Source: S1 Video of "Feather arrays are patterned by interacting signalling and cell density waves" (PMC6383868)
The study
The authors ask how the arrangement of feathers is laid out in embryonic bird skin, examining intercellular signals, movement and density of mesenchymal (dermal) cells, and tissue mechanics, mainly in chicken embryos and skin explants.

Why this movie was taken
To follow cell density in developing skin live. Dorsal skin from an embryonic day 6.5 chicken embryo of the CAG-GFP transgenic line was mounted on a filter and cultured; no perturbing treatment is mentioned. All cells express GFP (green), epidermis and mesenchyme alike, so brighter regions are read as higher cell density; single cells are not selectively labelled. Single panel, live fluorescence microscopy. In the paper's stills of such a time-lapse, anterior is up, with the left-right axis horizontal and the dorsal midline running vertically. The caption gives 70 h in total; the methods give one image every 10 min, but the file has 256 frames, so the frame spacing is uncertain. The printed clock appears to drop whole days (the last frame reads 22:02:22). Scale bar 500 µm.

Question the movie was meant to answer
How does the distribution of cell density across the dorsal skin change over time, and where and when do any changes occur?

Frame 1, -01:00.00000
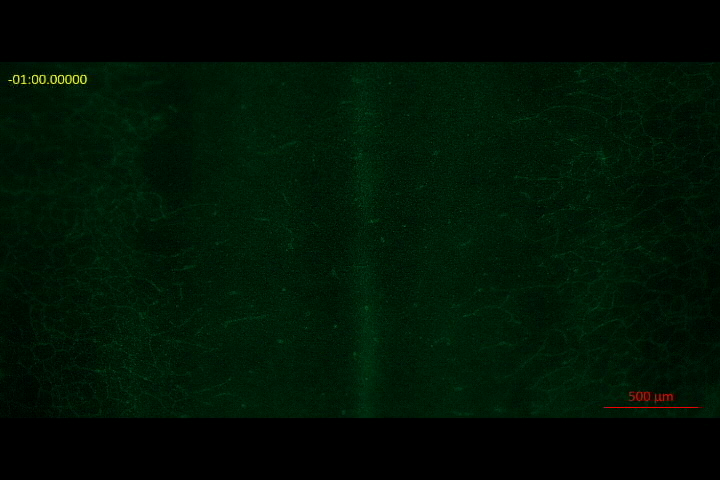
Embryonic dorsal skin is a two-layered system: an epithelial sheet, the epidermis, lies over loose mesenchyme that will become dermis, and in the back this mesenchyme comes largely from the somites. From other work, feather primordia arise where the two layers signal to each other. The epidermis thickens into placodes and mesenchymal cells gather beneath them, with FGFs promoting aggregation, BMPs restraining it and EDA/EDAR supporting primordium formation. In the chicken dorsal tract, rows typically appear first near the midline and are added laterally. Since every cell carries GFP, this movie asks whether tissue density changes ahead of the primordia or only as they form. It cannot by itself separate cell migration from proliferation, layer thickening or tissue contraction.

At the start, the skin is still unpatterned: neither flank shows repeated condensations, and GFP is low and nearly even across them. The one organised feature is a faint, continuous stripe along the dorsal midline, somewhat stronger posteriorly, which suggests locally denser or thicker tissue. It is not yet divided into spots. The branching, mesh-like strands, most extensive in the lateral skin, are probably the vascular plexus rather than feather pattern, while the scattered short bright bodies near the midline cannot be identified.

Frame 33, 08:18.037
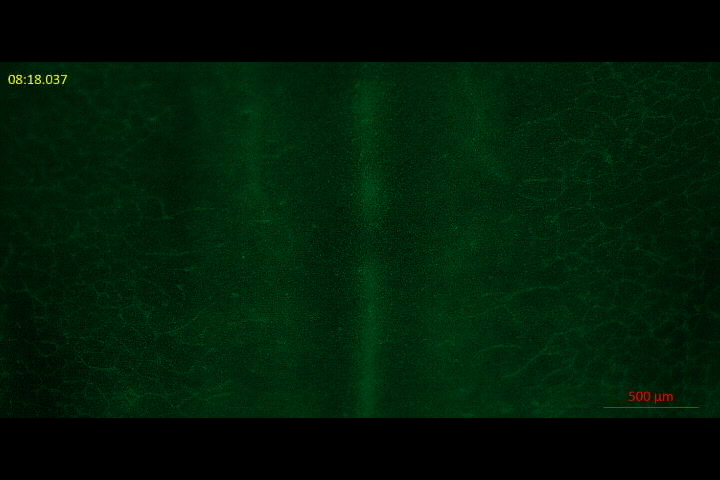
The skin is moving from a nearly even sheet to tissue with long density domains. Over about nine clock hours the midline stripe strengthens but becomes discontinuous: a weak stretch at mid-trunk level is a clear gap by about 5 h, and the anterior segment grows uneven, with a denser patch just ahead of the gap. This could be the first step in breaking a stripe into primordia, but one gap is not yet a periodic row.

Both flanks also gain cell density. Anteriorly, a faint longitudinal band emerges on each side roughly 600 µm from the midline, clearest after about 6–7 h, while more posterior flank tissue brightens only diffusely. The near symmetry and slow build-up suggest regional dermal densification, by local aggregation, proliferation or both, though epidermal thickening could contribute. The whole skin brightens too, so local contrast is the safer evidence. Density is therefore rising in bands before any flank spots appear.

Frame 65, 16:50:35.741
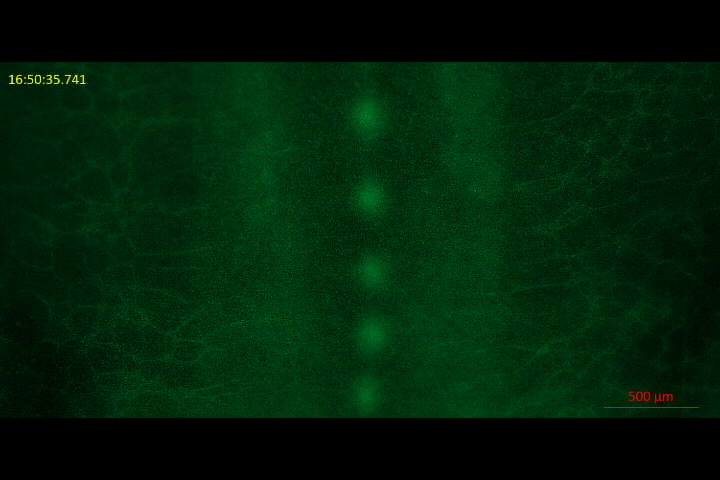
The midline stripe breaks up into a row of feather primordia, confirming that the earlier gap was its first step. The sequence runs mainly from anterior to posterior: the two anterior condensations round up first, by about 11 h, while the posterior stripe is still continuous. That stripe then swells at its anterior end, gains a second focus by about 12.5 h, and by about 14 h has split into three. The five spots, roughly 320–430 µm apart, then hold their places and become more distinct.

GFP in the foci nearly doubles over these hours, while the stretches between them stop brightening, the most posterior one dims, and the skin on either side catches up with them. This suggests that mesenchymal cells gather locally from the stripe. Short-range, FGF-promoted aggregation limited by inhibition or by depletion of nearby cells would fit, but GFP shows neither signals nor cell paths.

Both flank bands gain contrast and dense tissue becomes clearer posteriorly, yet no definite spots form there. The straight outer borders of this tissue stay fixed and are probably joins between image tiles, so its true lateral limit is uncertain. The flanks lag behind the midline, and may still be building the density needed for condensation.

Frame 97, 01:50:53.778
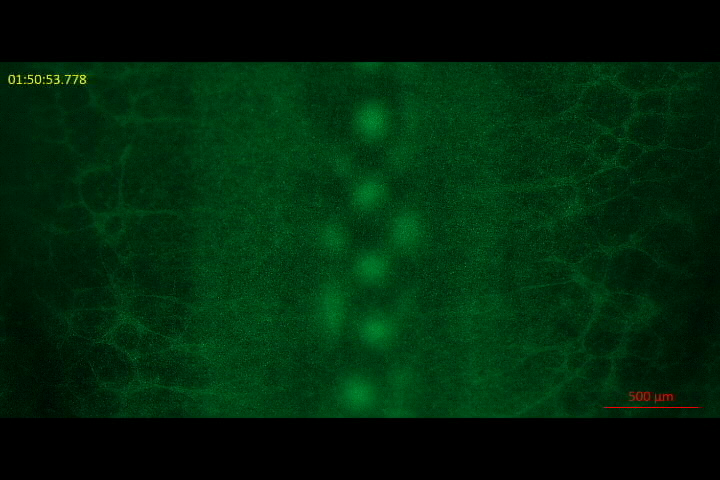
Patterning now spreads from the midline into the flanks: about nine hours on, the first lateral primordia condense beside the established row. One appears faintly at about 21:20 on one side, between the second and third midline primordia, and is distinct by 22:40. Partners on the opposite side follow by about 00:20, one still elongated along the body axis. Fainter foci then emerge both anteriorly and posteriorly, so this row does not simply start at its anterior end.

The new foci lie about 200 µm from the midline, opposite gaps in the first row, beginning a staggered, near-hexagonal array. They form near the medial edge of the dense flank tissue, which has broadened and evened out, rather than in the early bands' cores about 600 µm out. High density alone therefore does not set the site. Lateral spread of competence, perhaps through EDA, combined with inhibition or cell depletion around existing primordia, would fit, but neither is visible here.

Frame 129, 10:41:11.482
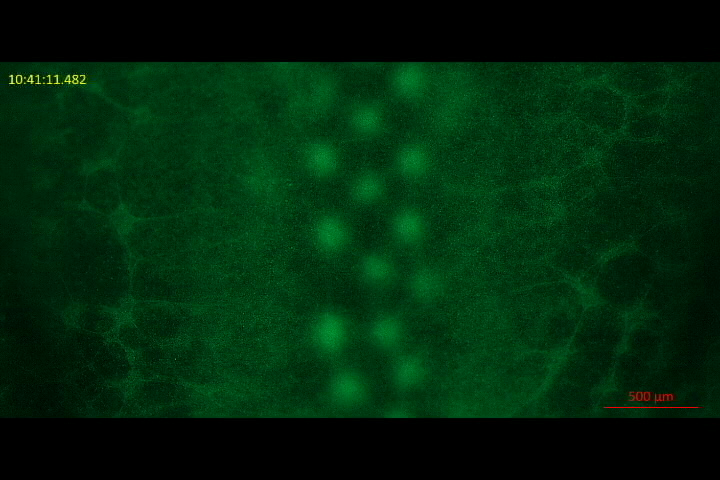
The flanking rows fill in and adjust their spacing: by about 07:40 paired primordia have rounded up beside the gap between the first two midline primordia. Anteriorly on one flank, an oblique ridge of dense tissue runs forward and outward from its new primordium by about 03:00. It brightens while the tissue lateral to it does not, and by about 10:00 has compacted into a separate focus, so flank primordia can also arise from a ridge. Posteriorly on the other flank, a diffuse strip resolves into a focus.

Several foci move as they condense. A weak one beside the third midline gap drifts roughly 150 µm outward and forward, becoming distinct by about 09:20. On the opposite flank the elongated focus compacts at its posterior end, its centre shifting about 80 µm to lie opposite the fourth midline primordium. The two posterior midline primordia each move about 50 µm, to opposite sides. Local pulling or repositioning between neighbours could explain this irregular hexagonal packing.

Surrounding tissue darkens as lateral foci brighten and surpass several midline ones, consistent with mesenchymal recruitment, though focus may affect that comparison. Faint patches farther laterally, one about 550 µm from the midline, may begin the next rows.

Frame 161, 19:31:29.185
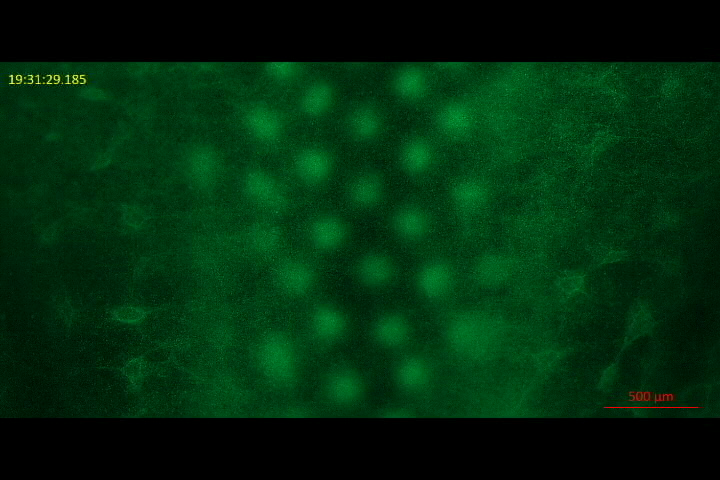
The flanks now lay down their second lateral rows, confirming that the faint patch about 550 µm from the midline marked a region about to form primordia. Foci begin as broad, diffuse zones and then compact, but not always steadily. That patch is strongest at about 12:40, loses about a quarter of its contrast by 16:50 while its neighbours strengthen, then re-forms some 60 µm farther back as an elongated focus with a weaker patch behind it. Early condensation can therefore loosen and settle elsewhere, probably as competing foci draw on the same cells. An opposite partner appears by 13:40 and is strong by 15:10. Foci farther anterior and posterior follow, most of them distinct by 18:10–19:30. One broad posterior zone is still compacting, and on one flank a third-row focus emerges about 850 µm out.

Most new foci sit opposite gaps in the row medial to them, so existing rows probably bias the next through inhibition or cell depletion. The second rows form near the early bands' position some 30 clock hours after those bands appeared, suggesting that dense dermis had to wait for a laterally spreading competence signal. One first-row primordium also shifts about 40 µm laterally, while tissue between medial primordia darkens, consistent with recruitment. The lateral vascular mesh, already coarsened into larger loops, fragments, perhaps because the explant's vessels regress without blood flow.

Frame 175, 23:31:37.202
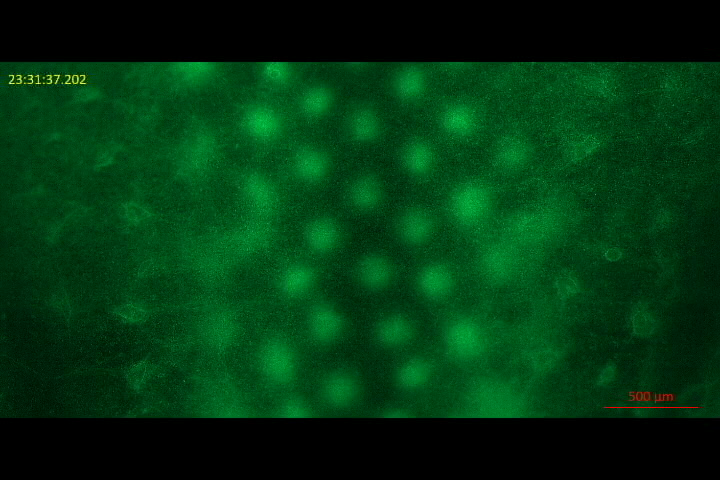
The flanks are building the next primordia through continuous ridges of dense tissue, not only through separate spots. On one flank at mid-trunk, the elongated second-row focus and the weak patch just behind it join by about 21:00 into an arc that bends laterally, and it is still unbroken at 23:31, so that focus is not yet an isolated primordium. On the other flank, a second-row focus extends into an oblique band toward third-row positions by about 22:00. These bands resemble the early midline stripe and the earlier anterior flank ridge and may likewise divide, with cells gathering where inhibition or depletion around older primordia is weakest.

Elsewhere condensation continues: the broad posterior second-row zone compacts into a round primordium, its neighbour two places anterior strengthens, and a third-row focus appears about 750 µm from the midline by 21:30. Posteriorly, new diffuse zones gather. The medial array holds its spacing, suggesting that established primordia are stable while the front moves laterally.

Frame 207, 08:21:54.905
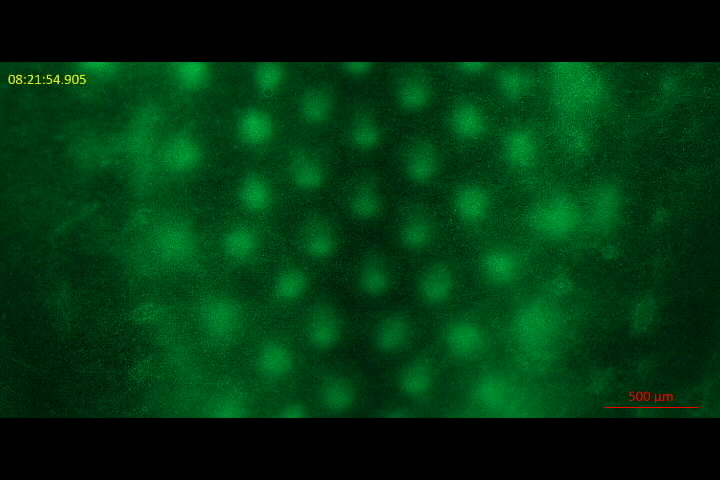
The flank ridges divide into primordia, supporting the earlier idea that they resolve as the midline stripe did. On one flank, the arc breaks behind its anterior focus by about 00:50. By 02:30–03:50 its middle portion has become a new second-row focus, about 680 µm from the midline, separate from a broad lateral zone. The opposite oblique band splits by about 02:30 into a second-row focus and a more lateral third-row condensation. Dense cells are probably drawn towards local centres as the tissue between them is depleted.

The front keeps moving outward: a third-row focus compacts anteriorly, transiently bridged to a new longitudinal band about 1.2 mm out. A broader band, about 1.1 mm out, builds anteriorly on the opposite flank from about 01:40 and is strong by 05:30; behind it another focus appears about 1.2 mm out by 08:20. Dense tissue and condensation thus advance together here.

Midline and first-row primordia shift posteriorly by roughly 35–70 µm, while most second-row foci move little, and the older primordia's posterior edges become sharper than their anterior ones. Lateral vessel fragments stay within about 10 µm along this axis, so drift of the whole explant is unlikely. This may be early bud polarity, since from other work polarizing activity lies in the posterior bud mesenchyme (PMC8214094), though local tissue deformation or focus could contribute.

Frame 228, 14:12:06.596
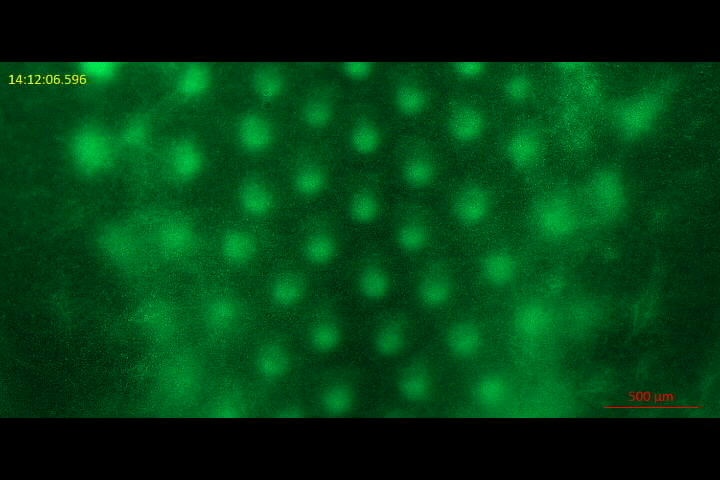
The outer flanks now build primordia almost from scratch, about 1.4 mm from the midline on both sides. Anteriorly on one flank, a faint patch becomes a distinct condensation by about 10:20 and is among the strongest by 12:20. Its opposite counterpart starts as an oblique streak and is compacting by 14:12. The dense longitudinal bands just medial to them resolve differently. One thins while a small focus within it brightens, so this band is condensing locally. The other thins without a comparable focus, perhaps losing cells to neighbouring condensations.

At mid-trunk, a broad zone gains a second lobe about 1.3 mm out, still bridged to its medial neighbour, while posterior flank tissue remains mostly diffuse.

The posterior shift now passes outward. Midline primordia brighten and sharpen but move only about 20 µm, whereas most second-row and anterior third-row foci, which had barely moved before, shift roughly 20–70 µm, and some gain sharper posterior edges. The newest outer condensations instead settle slightly anteriorly, so uniform drift is not the explanation. A wave of bud polarization following condensation would fit, as would uneven tissue deformation, and GFP cannot separate them.

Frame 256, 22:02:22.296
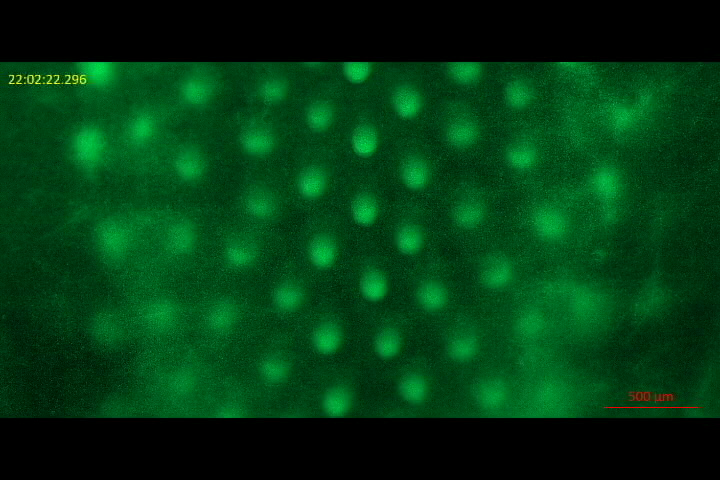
The skin is finishing its outer primordia while older ones mature towards buds. Dense zones in the outer flanks resolve again: on one side a mid-trunk lobe about 1.3 mm from the midline separates from its medial neighbour, and a faint focus appears behind it by about 20:40. On the other, an elongated condensation rounds up anteriorly by about 19:30, leaving a posterior tail, and a more posterior zone gains a lobe about 1.1 mm out.

Anteriorly, the small focus within the thinning band grows into a distinct primordium. The condensation at the end of the opposite oblique streak peaks at about 15:00, then loses roughly a third of its contrast and only partly recovers, so new outer foci are not yet secure.

Midline and first-row primordia become crisp ovals with sharp posterior edges, probably as buds rise, though focus could contribute; in other explants stiff dermal condensates push up through softened epidermis (PMC13226717). Second- and third-row foci shift another 20–45 µm posteriorly, the midline about 20 µm. The difference between rows is now small, so polarity and tissue deformation both remain possible. Posterior flanks are still diffuse, so maturation remains graded from midline to flank.

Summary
Embryonic skin makes feathers by gathering cells into regularly spaced primordia; other work attributes this to epidermal–mesenchymal signalling, with FGFs promoting aggregation and BMPs limiting it (PMC6448946). Counting the dropped days, the clock runs from −1 to 70 h. The skin began nearly even, with a faint midline stripe. By 8 h the stripe had strengthened and a gap had opened, while diffuse dense bands appeared in both flanks. By 17 h it had divided into five midline primordia. First-row flank primordia condensed from about 21 h and were largely established by 35 h, mostly opposite midline gaps, some moving 80–150 µm as they condensed. Second rows followed by 36–44 h, and more lateral ones from about 44 h, some through ridges or broad zones that later divided. By 56–70 h condensation reached about 1.4 mm from the midline, while medial primordia became crisp ovals, probably rising as buds. Local activation with inhibition or cell depletion fits this sequence, but the movie shows neither signals nor cell paths.

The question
Density rises first in continuous domains and then becomes concentrated in spots. The midline leads: a stripe at −1 h becomes five foci by 16:50. Dense flank tissue builds, then resolves into staggered foci spreading laterally (19:31, 43.5 h), while tissue between them darkens. Broad dense zones still lie at the outer front at 08:21 (56 h), and some divide by 22:02 (70 h). Posterior flanks lag. The movie answers where and when fairly clearly, but only partly as a measure of cell density, because thickness, focus, GFP level and probable tile joins also affect brightness. In a companion explant, separately labelled donor mesenchyme concentrates in the same kind of spots, so mesenchymal condensation contributes. This movie cannot show whether migration, proliferation or contraction concentrates the cells, though other work favours directed migration (PMC13226717), or whether density triggers patterning.

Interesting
1. Early flank bands about 600 µm out preceded nearby second-row primordia by some 30 h. Dense dermis may need a later competence signal, or may have remained below a density threshold; other work finds that a laterally spreading EDA wave lets mesenchyme pattern at lower density (PMC6448946). The delay is clear, its cause here uncertain. Early local EDA or FGF activation, with nuclear counts, could test this.

2. Midline, first-row and second-row primordia moved posteriorly by roughly 60–110 µm between 43.5 and 70 h. The midline and first row moved most by 56 h, and most second-row foci later, while lateral vessel fragments stayed nearly still along this axis. That argues against drift of the whole explant and suggests a posterior shift spreading outward behind condensation. I am confident of the shift, not whether bud polarity or tissue deformation causes it. Tracking labelled interbud cells alongside polarity markers would separate these.

3. The lateral mesh, probably vascular, began as a fine network, coarsened into larger loops by about 26 h, was fragmentary by 43.5 h and scarcely visible by 70 h. Vessels may regress without flow or remodel as dermis thickens, though brighter tissue could hide them. I am moderately sure of the loss. Endothelial labelling in explants and intact embryos would test it.

